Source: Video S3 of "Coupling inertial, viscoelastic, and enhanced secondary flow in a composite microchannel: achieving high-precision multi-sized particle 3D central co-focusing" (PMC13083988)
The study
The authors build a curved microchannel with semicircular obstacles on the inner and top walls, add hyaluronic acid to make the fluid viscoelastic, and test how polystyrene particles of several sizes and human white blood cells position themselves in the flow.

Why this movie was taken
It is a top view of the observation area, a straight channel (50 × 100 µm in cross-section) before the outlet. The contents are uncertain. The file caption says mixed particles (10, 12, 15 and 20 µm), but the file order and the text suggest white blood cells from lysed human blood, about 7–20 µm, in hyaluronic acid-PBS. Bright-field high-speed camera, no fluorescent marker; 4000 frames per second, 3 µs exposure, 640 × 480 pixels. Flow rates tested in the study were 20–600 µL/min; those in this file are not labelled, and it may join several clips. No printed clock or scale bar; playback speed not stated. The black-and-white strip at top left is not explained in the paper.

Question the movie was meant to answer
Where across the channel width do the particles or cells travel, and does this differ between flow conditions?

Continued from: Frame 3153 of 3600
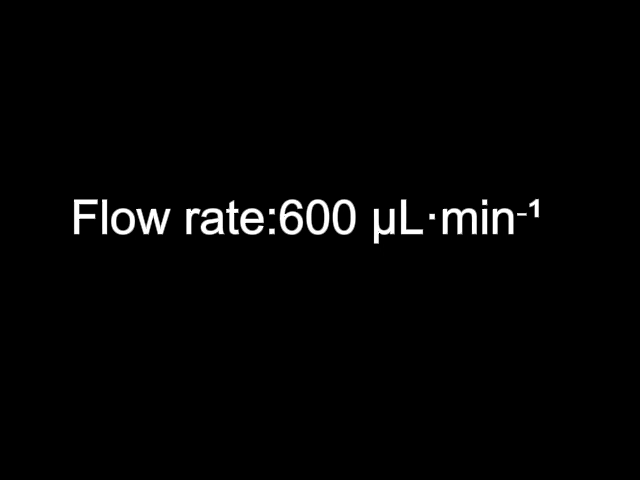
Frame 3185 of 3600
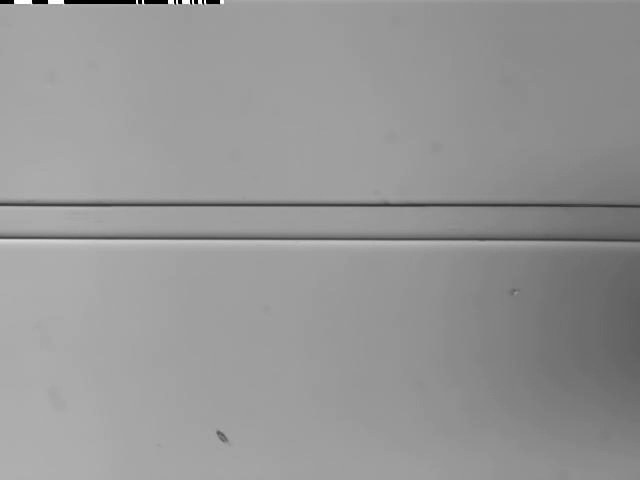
The flow, now at 600 µL/min, has no clear leukocyte in view at this first look, so the question of off-centre paths at the top rate stays open. Very faint streaks lie along the flow inside the channel, one roughly 30% of the way across, but none is distinct enough to count as a cell.

The 500 µL/min clip also opened with an empty channel and later carried many cells, so this is probably another chance gap in a dilute, uneven supply. At a mean speed near 2 m/s, a cell crosses the view in about 0.5 ms, or two camera frames. Exposure blur could also spread the weak contrast of a small or out-of-focus leukocyte until it is hard to see, so faint cells may be undercounted at this rate.

No cell has visibly stuck to the walls. The specks outside them are not in the stream.

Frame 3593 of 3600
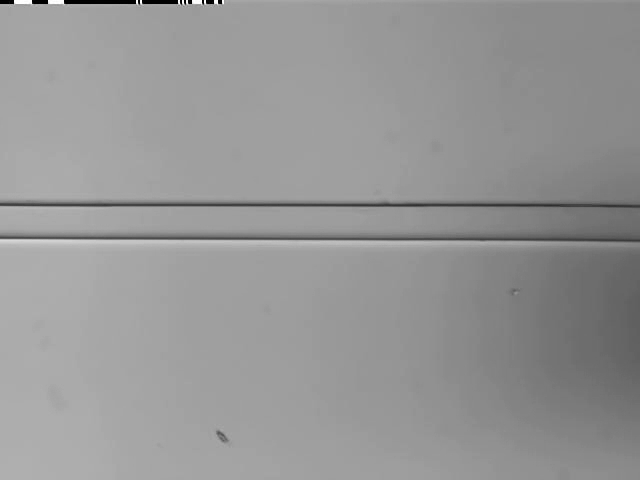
The flow at 600 µL/min still spreads its leukocytes over much of the width, so the fastest rate does not bring back the central band seen at 200. About 37 sightings run from about 16 to 88% of the way across with a scatter of about 11 µm, like that at 500, and fewer than half lie at 40–65%. Outer cells appear on both sides, about thirteen short of 40% and eight beyond 65%, and several pass within a few micrometres of a wall. The channel is empty at the end, and nothing has visibly stuck.

Spread to both sides suits outward inertial lift, with upstream secondary flow probably adding to it. Elastic push may also be weaker or even reversed near the centre, as reported for another shear-thinning polymer flow (PMC9781382). The broad, blurred cells suggest that depth differs too. Faint cells are easily missed at this speed.

The cells look more than twice as long as wide, while beads in the companion movie at this rate are only about 1.2 times. Blur alone therefore probably does not account for their shape, and leukocyte stretching is likely.

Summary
Human white blood cells, named on the opening card, are carried passively along the channel at eight rates from 20 to 600 µL/min. Stretched hyaluronic acid chains probably push them toward low shear and wall repulsion helps, while inertial lift and secondary flow from the upstream curve and obstacles can move them off-centre. None of these forces is seen directly. At 20 µL/min (from frame 65), about 48 sampled sightings centre on 52% of the width with a scatter of about 4 µm. At 50 and 100 (frames 481–1345), about ninety each scatter by about 6 µm, with the outer cells mainly on one side. At 200 (frames 1385–1793), about 110 scatter by about 5 µm, four in five at 40–65%. At 300 (to frame 2249) the scatter widens to about 6.5 µm. At 400 (frames 2289–2697) it reaches about 9 µm, with about 40% of cells beyond 65% on one side. At 500 and 600 (frames 2737–3593) cells run on both sides, from about 16 to 88%, with a scatter of about 11 µm. No cell visibly sticks to the wall. Black screens and cards separate the clips, so each rate shows different cells.

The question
The movie answers this for the channel width. Leukocytes travel mostly in a loose central band from 20 to 200 µL/min, begin to spread at 300, and are widely scattered at 400–600. There is no single optimum near 200, because 20 is at least as tight. In the companion top-view bead movie, the beads stay in a band with a scatter of about 4–5 µm at every rate, so the high-rate scatter belongs to the cells or their suspension, and is not a general effect of fast flow on this view. The 37–55 sightings per clip at 400–600, and low contrast there, mean that faint cells are undercounted. The movie cannot show which force sets the position, the depth in the channel or the leukocyte type, so dependence on size or cell type stays open.

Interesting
1. The leukocytes look increasingly elongated: about 1.2 times as long as wide at 20 µL/min, 1.4–1.5 at 50–200, 1.7 at 300–400 and above 2 at 500–600 (frames 2737–3593). Beads in the companion movie go only from 1.1 to 1.2. The cells are probably being stretched. Confidence is moderate, since defocus or a different exposure could contribute. Compare live, fixed and actin-disrupted leukocytes at one exposure.

2. Leukocytes lose their central band at 400–600 (frames 2289–3593) while beads keep theirs. Soft cells may respond differently from beads once elastic and inertial forces are strong, or a broad size range may settle at several positions. In another polymer flow, faster flow alone split one particle stream into two (PMC9781382). Confidence is moderate for the difference and low for the cause. Run size-matched beads, and fixed and sorted leukocytes, at 400 µL/min from the top and side.

3. Close pairs or compact clusters pass occasionally (before frame 449, and by frame 1793), but they are rare. Activation or leaked DNA could join cells. Bridging by hyaluronic acid through CD44 is less likely, because neutrophils do not bind soluble hyaluronic acid and monocytes gain binding over 2–3 days of activation (PMC4396519). Confidence is low, since overlap in depth is possible. Test with DNase, CD44 blocking and hyaluronic-acid-free buffer.

